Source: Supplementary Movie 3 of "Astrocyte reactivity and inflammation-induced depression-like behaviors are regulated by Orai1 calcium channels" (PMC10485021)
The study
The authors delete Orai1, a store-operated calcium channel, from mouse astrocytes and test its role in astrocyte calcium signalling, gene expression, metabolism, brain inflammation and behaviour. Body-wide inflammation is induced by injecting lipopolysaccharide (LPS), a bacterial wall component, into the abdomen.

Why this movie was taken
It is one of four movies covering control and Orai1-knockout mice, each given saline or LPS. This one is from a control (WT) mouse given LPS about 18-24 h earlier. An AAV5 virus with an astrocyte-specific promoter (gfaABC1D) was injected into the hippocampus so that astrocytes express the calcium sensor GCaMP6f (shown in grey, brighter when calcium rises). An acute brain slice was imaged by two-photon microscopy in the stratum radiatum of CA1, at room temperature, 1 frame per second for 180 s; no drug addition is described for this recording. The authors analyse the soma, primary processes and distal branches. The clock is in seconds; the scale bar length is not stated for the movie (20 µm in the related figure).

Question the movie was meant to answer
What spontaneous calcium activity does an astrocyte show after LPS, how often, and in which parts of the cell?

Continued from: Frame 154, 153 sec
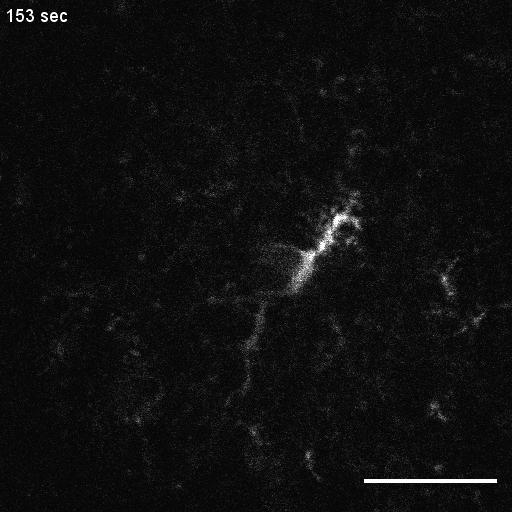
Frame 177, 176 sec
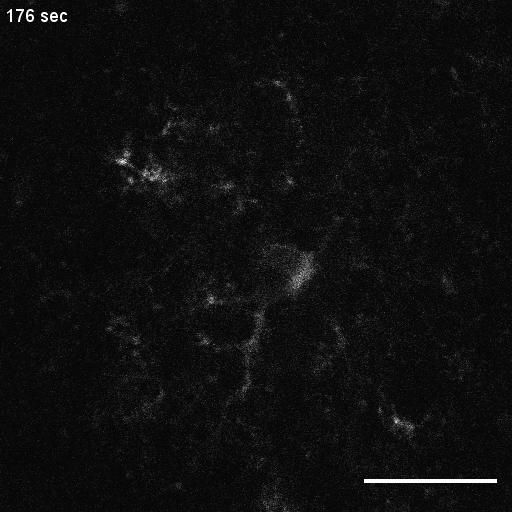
The astrocyte lets its opposite-pole activity lead into a third, weaker somatic response, then returns to branch signalling. The process stays bright from 153 to 160 s, far longer than after its earlier firings, dipping at 155 s and 157 s and recovering. This suggests repeated IP3-receptor release; sustained entry, including through Orai1, is possible. The somatic wedge, which had sunk to a modest level at 155-157 s, rises steeply at 158 s and peaks at 160-161 s as the process fades, so the soma probably added its own release, primed by the process. The presumed nuclear area rises only slightly, so this response stays within the wedge and does not sweep the soma. By 163 s the soma is near rest, again leaving little room for a large sustained Orai1 current.

The offshoot at the primary process's first swelling fires from about 164 to 172 s; at 170 s the swelling itself joins it briefly, without igniting the rest of the process. The compact distal site that was lit from 134 to 149 s fires again from 159 s, dims at 165-167 s and is bright from 168 to 175 s, favouring repeated bouts at one place. A distal leaflet cluster fires at 171-174 s and a neighbouring one from 174 s; local spread or separate triggers could explain that order.

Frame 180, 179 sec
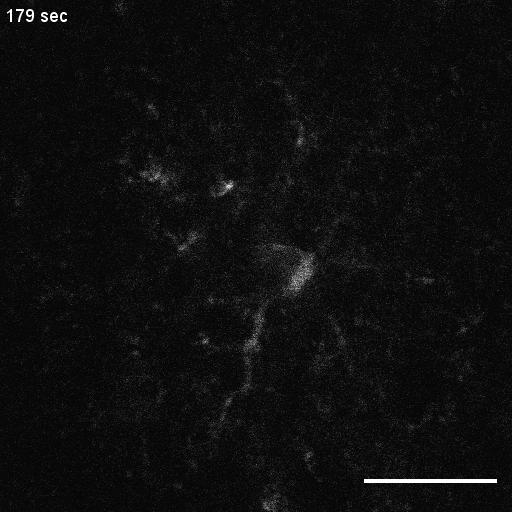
The astrocyte ends the recording as it spent most of it, signalling in fine branches while its soma stays near rest. The distal leaflet cluster lit at 176 s fades over 2 s while its neighbour stays active until 178 s, so the two clear separately. Leaflets near the soma and a curved distal branchlet each flare at 177 s and are largely dim by 178 s. One compact site brightens at 177 s, dims, then brightens again at 179 s, favouring brief repeated release or entry over a steady Orai1 current. In a short bent branch, one limb lights at 178 s and the other at 179 s, possibly local spread.

The primary process's thin continuation brightens at 178 s and weakens by 179 s, without igniting the stretch beside the soma.

Across the movie, frequent branch events contrast with two full and one weaker somatic response. IP3-receptor release probably drives the larger events, but this cell alone cannot show what LPS or Orai1 contributes; that needs the saline and knockout recordings.

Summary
This CA1 astrocyte signals with calcium at three scales: tiny branch sites, whole processes and, rarely, the soma. IP3-receptor release from endoplasmic reticulum probably drives the larger events, pumps clear them within seconds, and Orai1 may help refill stores. None of these molecules was measured.

The primary process fires at 9 s and at 13-16 s, with only a partial somatic rise each time, and then at 39-40, 57-58, 92-93 and 128 s with no somatic response. At 57-58 and 92-93 s calcium visibly travels from the distal end toward the soma and stops at or before the base. The soma first fires fully at 76 s and calcium spreads into processes at 77 s; the opposite-pole process fires more strongly at 81 s, then again at 104-106 and 136-137 s without the soma. At 144 s it fires once more, and this time the soma follows at 145-146 s and the primary process at 146-148 s. It re-fires at 153 s, stays active to 160 s and leads into a weaker, wedge-limited somatic response at 158-162 s. Somatic signals decay without a plateau, and by 179 s mainly branches are active.

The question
The movie largely answers it for this cell. After LPS, the astrocyte shows spontaneous activity mainly in distal branches, with some site active in essentially every frame. Its soma responds clearly three times in 180 s: fully at 76 and 145-146 s, more weakly at 158-162 s. Small somatic rises also accompany process events at 10, 15 and 153 s. The primary process fires strongly over much of its length six times outside the somatic events (9, 13-16, 39-40, 57-58, 92-93, 128 s) and joins the events at 77 and 146-148 s, with several smaller local rises. The opposite-pole process is strong at 77 (with the soma), 81, 105, 136-137, 144-147 and 153-160 s.

Exact branch rates need defined regions and thresholds. One cell in one optical plane cannot show what LPS changed or what Orai1 contributes.

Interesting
1. Crossing from process to soma is conditional. The primary process never ignites the soma, and the opposite-pole process fails at 105 and 136-137 s yet leads the soma at 144-145 and 153-160 s. Geometry alone cannot explain this; recent firing, IP3 level or store content might. In CA1 astrocytes of awake mice, spread from processes to soma is also conditional, on arousal and prior calcium level (PMC11089000). Confidence in the order is high, in the cause low. Local IP3 uncaging at set intervals with fast volumetric imaging would test it.

2. The opposite-pole process has a recurring start site. One small spot lights a second or more before the firings at 104, 136, 144 and 153 s, and alone, weakly, at 65-67 s. It may hold clustered IP3 receptors or lie at an active synapse. The recurrence is fairly sure. Receptor mapping, and blocking neuronal activity, would separate these. Re-firing within about 5-9 s also means stores refill quickly or empty only partly; an endoplasmic reticulum calcium sensor, with and without acute Orai1 block, would tell.

3. Some compact distal sites stay bright for about 8-16 s (38-45, 93-104, 134-149 s) while their neighbours change, and return in later bouts; the site lit at 134-149 s is active again at 159-175 s with a dip at 165-167 s. They could mark repeated release, mitochondrial calcium release or local entry, sources known for microdomain events in other astrocytes (PMC8533159). The persistence is sure, its source unknown. Faster imaging with mitochondrial labelling, IP3R2 deletion, calcium-free solution and tetrodotoxin would help.

